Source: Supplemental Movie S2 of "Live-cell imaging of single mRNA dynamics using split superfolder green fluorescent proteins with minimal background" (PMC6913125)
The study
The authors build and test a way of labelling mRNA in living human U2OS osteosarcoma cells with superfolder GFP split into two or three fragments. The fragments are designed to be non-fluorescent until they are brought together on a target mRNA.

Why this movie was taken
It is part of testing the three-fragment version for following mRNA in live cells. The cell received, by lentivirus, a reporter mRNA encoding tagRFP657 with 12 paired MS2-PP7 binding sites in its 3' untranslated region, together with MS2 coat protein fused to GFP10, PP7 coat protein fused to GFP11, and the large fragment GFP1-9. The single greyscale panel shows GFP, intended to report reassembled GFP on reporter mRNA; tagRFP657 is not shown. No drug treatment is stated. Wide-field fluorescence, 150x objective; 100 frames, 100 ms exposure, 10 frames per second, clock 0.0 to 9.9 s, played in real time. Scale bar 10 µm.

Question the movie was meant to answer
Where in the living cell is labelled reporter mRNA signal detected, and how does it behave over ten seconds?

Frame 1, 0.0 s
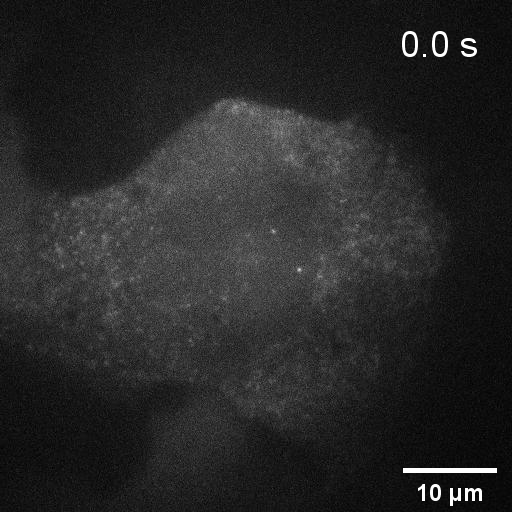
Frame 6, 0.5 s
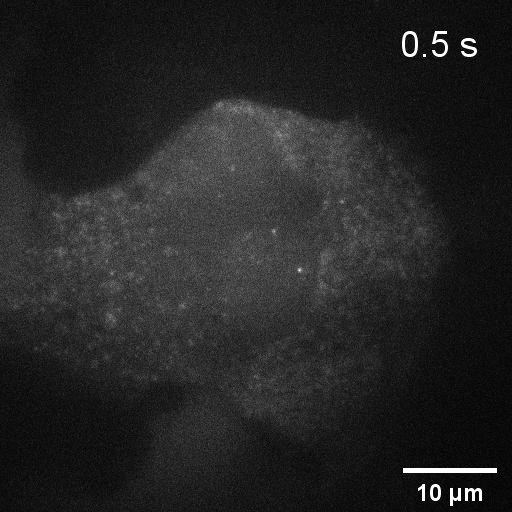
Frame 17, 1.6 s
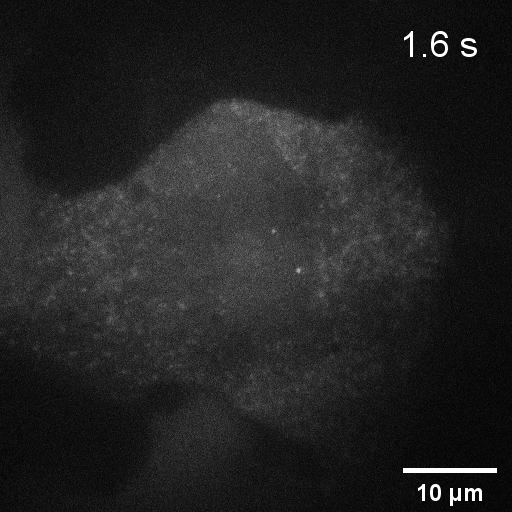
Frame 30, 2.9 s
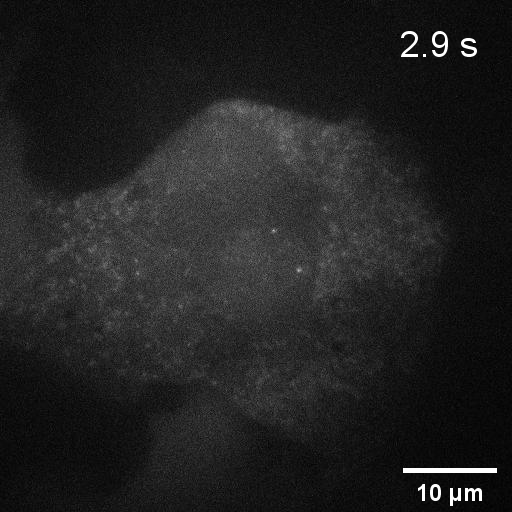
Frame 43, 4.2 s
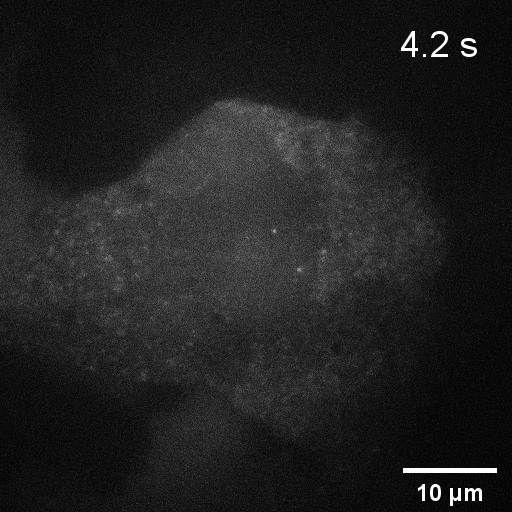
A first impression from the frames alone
Bright nascent-RNA sites sit awkwardly with slow GFP assembly, which suggests a pool of pre-assembled or recycled fluorescent coat-protein complexes. Frames: two anchored spots, the brightest points in the cell, sit in a smooth haze for the whole movie. Known: split-GFP assembly and maturation are slow and irreversible in other systems, whereas a nascent transcript usually stays at its gene for only minutes. Inference: if these spots are transcription sites, much of their GFP was probably already fluorescent when it bound. MCP-GFP-PCP complexes released from degraded mRNA could re-enter the nucleus and bind new RNA, and they would also contribute to the haze. Labelling would then behave partly like a conventional pre-formed fluorescent coat protein, with background growing over time. Alternatives are unusually long-lived nascent RNA, RNA retained near the gene, or stable aggregates.

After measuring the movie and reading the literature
Gene-site glow does not show recycled labels
In one cell, two bright fixed RNA spots sit in a hazy nucleus; whether their split-GFP label had already assembled before it reached new RNA was not tested, and most of the paper's figures argue against a large ready-made pool.

The two spots are real, in one cell. They are fitted in 99 of 99 usable frames, stay 4.97 µm apart and move only within a small area. They are among the two brightest local features in nearly every frame and about four to six times brighter than faint nuclear puncta, which were hand-picked. The haze is not wholly smooth: averaging reveals about a dozen weak, near-static puncta. Movie S1 has haze and static puncta but no such dominating pair. The paper arrows the same spots in Fig. 4C as presumed transcription sites. 

The decisive tests of pre-assembly have not been done: spot bleaching and recovery, induction timing, and nuclear background after transcription block. The movie cannot replace them. Spots lose roughly 24-34% over ten seconds and haze 10-19%, but the haze value depends on the background assumed, and faint puncta vary from heavy bleaching to none. Free and bound GFP also receive the same light, so this does not measure exchange. 

The timing argument is weaker than stated. Intact sfGFP matures with a half-time near 7 min in yeast, and the authors allow 5-40 min before export. Split-GFP association is reported as slow, so some tension remains. 

The paper's still images lean against a large ready pool. In the one two-fragment cell of Fig. S5A, bright nuclear FISH foci are not visibly green within a hazy green nucleus. Nuclear labelling is less efficient than cytoplasmic in both systems, n=5 cells. Most tripartite nuclei shown are dimmer than the cytoplasm, unlike nuclei with intact MS2-GFP. 

One image leans the other way. The authors report unchanged background after DRB, but the plotted value is the cytoplasmic median, n=8 cells. The fragments carry nuclear localisation signals. In the one cell shown, the nucleus goes from darker than the cytoplasm at 0.5 h to as bright or brighter at 5.5 h. This is judged by eye in a projected cell that changed shape. Two bright nuclear spots at 1.5 h of DRB also leave retained RNA or aggregates open. 

I favour assembly on RNA at or near the gene (55%), then aggregates or retained RNA (25%) and a recycled pool (20%). Irreversibility and background growth are known limits; only the recycling step is left as new, and it is a hypothesis. Cheapest next test: measure nuclear background in the existing DRB stacks.

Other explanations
(1) Recycled or pre-assembled MCP-GFP-PCP contributes appreciably to the spots, about 20%. For: the parts carry an NLS; assembly is irreversible; in 1 of 1 DRB cell shown in Fig. S4A the nucleus is darker than nearby cytoplasm at 0.5 h and as bright or brighter at 5.5 h (by eye). Fig. S4C measures cytoplasmic median only (about 100, 105, 110%, n=8 cells), so nuclear build-up is unmeasured. Against: Fig. S5A foci; mostly dim tripartite nuclei; no noticeable background rise over passages (text); the DRB cell changed shape and is a z-maximum projection; dim haze without RNA (Fig. 2D) shows RNA dependence, not recycling. 
(2) Aggregates, long-retained RNA or decay-fragment clusters, about 25%. For: two bright nuclear spots at 1.5 h of DRB in 1 of 1 cell shown, not obvious at 0.5 h. They may be mRNAs, another focus, or incomplete block. Against: the authors' usual 1-2 loci, no noticeable decay-fragment accumulation, none seen without RNA. 
(3) Hot pixels or camera artefact: rejected; spots span several pixels, jitter and bleach. 
Haze source: partly slower-bleaching or out-of-focus light is possible but not established, because the contrast depends on background choice.

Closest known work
Nearest: PMC6913125 (source, opened): same spots; names slow maturation, irreversibility and background growth. Left over: re-entry of assembled complexes and their binding to new transcripts, a hypothesis only. PMC12390704 (passages opened): irreversible BiFC can skew later events in RNA imaging; no recycling to transcription sites in passages read. PMC6597557 (passages opened): GFP-type complementation slow and irreversible, for protein pairs. PMC6678664 (passages opened): split-GFP review; same kinetics statement. PMC8822845 (passages opened): same array with split FPs in plants, low nuclear background. PMC8938947 (passages opened): sfGFP half-time 6.9 min in yeast. PMC5501912 (passages opened): defective transcripts can be retained at genes. Decay-fragment papers cited by the source (Garcia, Heinrich, Tutucci) not opened.

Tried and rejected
Spot-versus-haze bleaching as an exchange test: the whole field is illuminated, and the contrast shrinks with background choice. Individual faint puncta as bleaching standards: too scattered. Step counting of molecules: not attempted, single-frame noise about 10%. Faint shoulder 5-8 px right of spot 1: too weak to interpret. Pixel measurement of Fig. S4A: figure files not readable by script, so by eye. Movie S1 as a no-RNA control: it contains reporter mRNA.

